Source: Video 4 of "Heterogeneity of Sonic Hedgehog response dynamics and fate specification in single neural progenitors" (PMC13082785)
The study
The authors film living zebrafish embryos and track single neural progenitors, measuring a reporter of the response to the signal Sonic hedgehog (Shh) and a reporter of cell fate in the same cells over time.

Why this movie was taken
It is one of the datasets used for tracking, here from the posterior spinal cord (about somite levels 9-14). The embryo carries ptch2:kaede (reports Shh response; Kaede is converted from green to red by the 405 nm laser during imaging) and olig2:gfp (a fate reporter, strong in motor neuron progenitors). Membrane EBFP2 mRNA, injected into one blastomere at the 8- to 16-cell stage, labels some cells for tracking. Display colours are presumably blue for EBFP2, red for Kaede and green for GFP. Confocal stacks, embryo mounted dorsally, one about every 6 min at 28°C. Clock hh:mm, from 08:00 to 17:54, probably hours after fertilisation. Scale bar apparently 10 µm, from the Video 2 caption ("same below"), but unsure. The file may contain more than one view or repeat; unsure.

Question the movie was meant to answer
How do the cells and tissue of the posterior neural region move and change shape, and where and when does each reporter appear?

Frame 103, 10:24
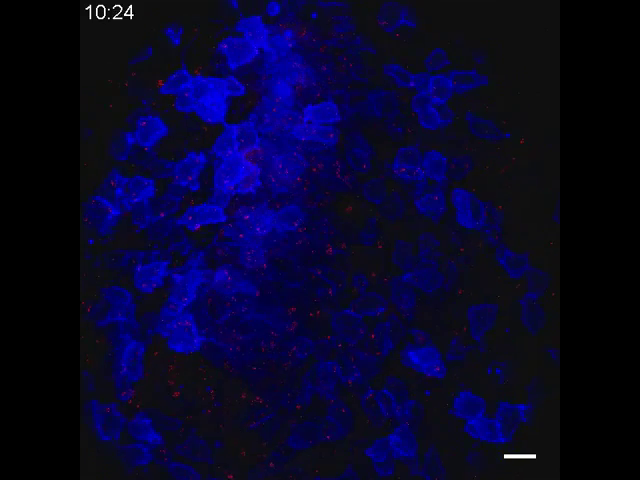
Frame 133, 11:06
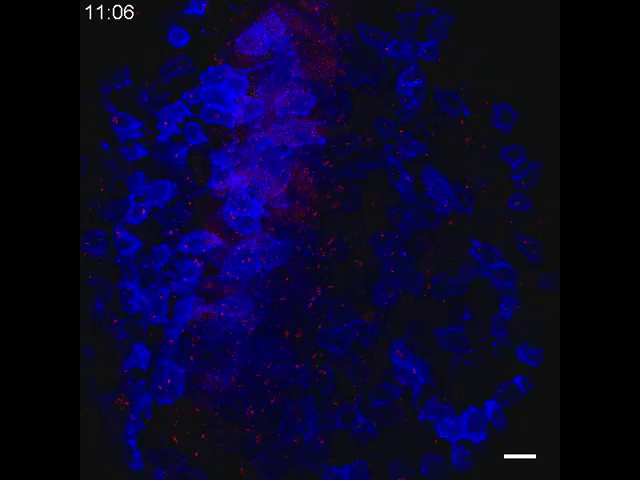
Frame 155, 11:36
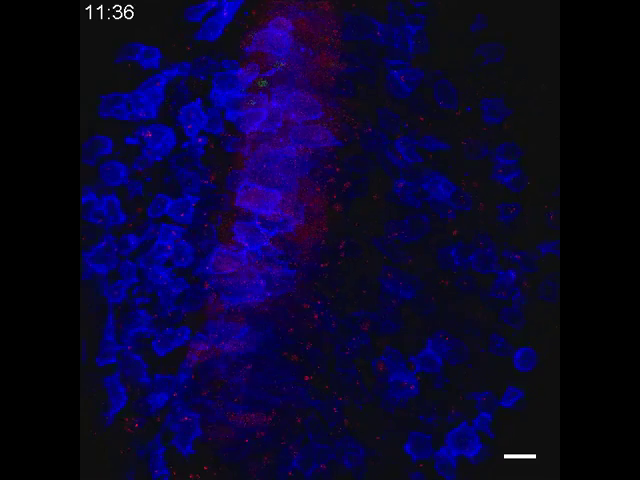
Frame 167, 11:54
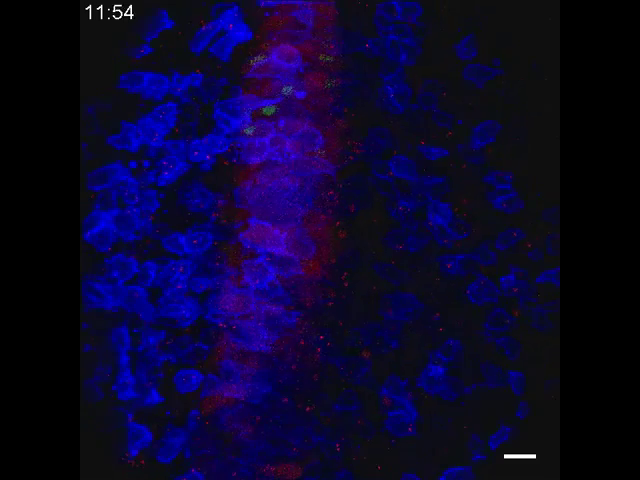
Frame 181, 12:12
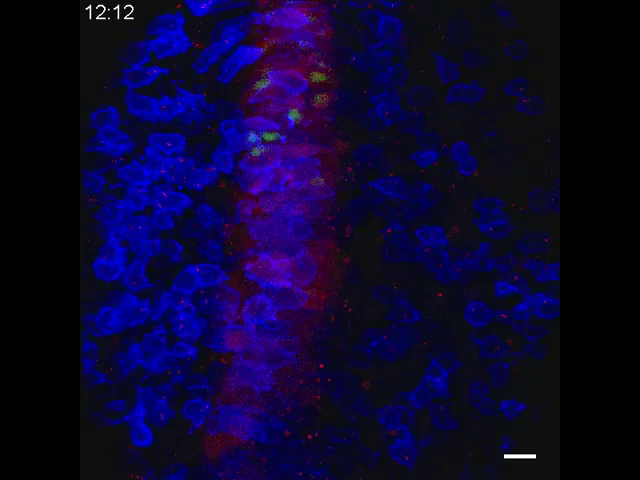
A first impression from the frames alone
Where the Shh response is first visible, the fate report comes late, so the Kaede-to-GFP lag varies along the axis. Seen: the first diffuse Kaede (10:18-10:48) lies partway along the strip. Following its position through the drift by eye leads to the boxy Kaede-filled cells of 11:36-11:54. These sit about 3-4 bar lengths behind the first olig2:gfp patches. That tissue stays mostly Kaede-only at 12:48-13:06 and is only speckled with GFP around 13:42-14:12. The local lag is therefore roughly 2.5-3 h or more, against 30-60 min for the tissue as a whole. Inference: time since response onset does not set fate timing alone; axial age, competence or response level may gate olig2. Main alternative: the early Kaede belongs to adaxial or notochord-adjacent mesoderm, which would never switch on olig2. The tracing is by region, not by single cell.

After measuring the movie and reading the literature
Fate marker lags signal response more toward tail
In one filmed zebrafish embryo, tissue of the future spinal cord that first showed a response to Sonic hedgehog took about two to three hours to show substantial motor-neuron fate reporter, while tissue just in front of it took about one to one and a half hours; a second embryo shows the same direction, but single cells were not followed.

As the zebrafish spinal cord forms, its ventral cells respond to Sonic hedgehog and some then switch on olig2, the motor-neuron progenitor gene. Is the interval between visible response (ptch2:kaede) and visible fate (olig2:gfp) the same along the body? Single cells could not be followed in these rendered projections, so the answer is for tissue only.

The observation holds. Diffuse Kaede first appears at 10:24 about a third of the way down the strip; the first GFP appears at 11:24-11:36 farther forward. I measured tissue drift and followed material lines. Anterior tissue takes a median of about 90 min, tissue containing the first patch about 180 min, and posterior is longer in 12 of 12 threshold pairs. The 37 lines overlap and amount to about 14 independent levels in one embryo. The change is a step about 65-70 µm from the top, so it is close to a comparison of two zones. The scale bar is about 20 µm.

In this movie Kaede onset is nearly simultaneous (4-16 min per 100 µm) while GFP onset progresses (58-126). In the anterior movie the lag also lengthens posteriorly in 7 of 7 pairs, from -42 to -96 min in front to +12 to +48 behind. But there Kaede runs backwards at the front edge, so the simple contrast is clean in one of two embryos.

Several measurements weigh against a pure timer. Isolated GFP cells appear at or behind the step by about 12:00-12:36, so some cells are not that late; strip means report how much tissue has turned on. Kaede is mostly higher at GFP onset posteriorly, which argues against weak response but also fits a larger share of future floor plate, which raises Kaede fast and makes little olig2. Visible Kaede onset differs between datasets, so sensitivity matters.

The mesoderm alternative is unlikely: cross-sections in Video 1, another embryo, show first and brightest Kaede in a superficial midline layer, with deeper columns later, and the late tissue here gains GFP cells.

The source paper already reports that response duration predicts posterior fate poorly and suggests later or more variable specification. It plots no lag along the axis and warns against cross-correlating the reporters. In amniotes, posterior FGF sets how progenitors interpret Shh as the axis elongates. Six searches found no published axial lag map in zebrafish.

Seen: a tissue-level lag that lengthens posteriorly in two embryos. Untested: whether a maturation timer, cell mix or detection causes it. Single-cell lags split by fate in the raw stacks would decide.

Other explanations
1. Different cell mix: early Kaede cells are largely future lateral floor plate, with faster Kaede and low olig2 (Fig. 2). About 0.25 as main cause. For: boxy Kaede-bright cells stay red beside GFP cells; higher Kaede at GFP onset; first isolated GFP cells are early even behind the step. Against: GFP later fills in across that axial level.
2. Detection, depth or 405-nm conversion shapes visible Kaede onset. About 0.15. For: Kaede becomes visible later in the anterior movie (about 11:20-11:40) than in the posterior one (10:40-11:00), so absolute onsets depend on dataset. Against: the direction holds in all threshold pairs.
3. Early Kaede is adaxial mesoderm. About 0.07. Against: in Video 1 cross-sections the first and brightest Kaede is a superficial midline layer, and deeper paired columns appear later and dimmer; but that is n=1, another embryo, and deep signal may be attenuated. Late tissue here also gains GFP cells.
4. Tracking error. About 0.03. Material lines overlie visible streaks.

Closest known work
Nearest: PMC13082785 (source, opened): same movies; response time predicts fate poorly posteriorly, specification perhaps later. Left as new: only the tissue-level lag map within a movie.
PMC4098999 (opened passages): in chick and mouse, posterior FGF via Nkx1.2 sets how progenitors interpret Shh as the axis elongates. Same principle of axial-age competence; differs in fates (floor plate, neural crest) and has no live response-to-olig2 interval.
PMC6733594 (opened passages): zebrafish ptc2:Kaede; Hh profiles largely similar along the AP axis at later stages, which is a different measurement; no fate lag.
PMC3369957 (opened passages): Kaede history in lateral floor plate and KA'' cells; Hh duration differs by fate, supporting rival 1. No axial lag in the passages returned.
PMC2879390 (abstract opening only, not opened).

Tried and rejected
The first combined analysis of Videos 3 and 4 returned no output; split and rerun. Fixed-position kymographs were rejected because tissue drifts up to 10-15 px per time point. GFP thresholds above 25 lose most posterior lines. A smooth gradient was rejected for Video 4: it is a step. A general claim that Kaede onset is simultaneous was dropped because Video 3 does not show it at its front edge. The front 30-50 µm of Video 3 is unreliable (tissue edge, strip moving sideways). The first reader's '30-60 min for the tissue as a whole' compares different places; matched anterior tissue takes about 60-130 min depending on threshold.

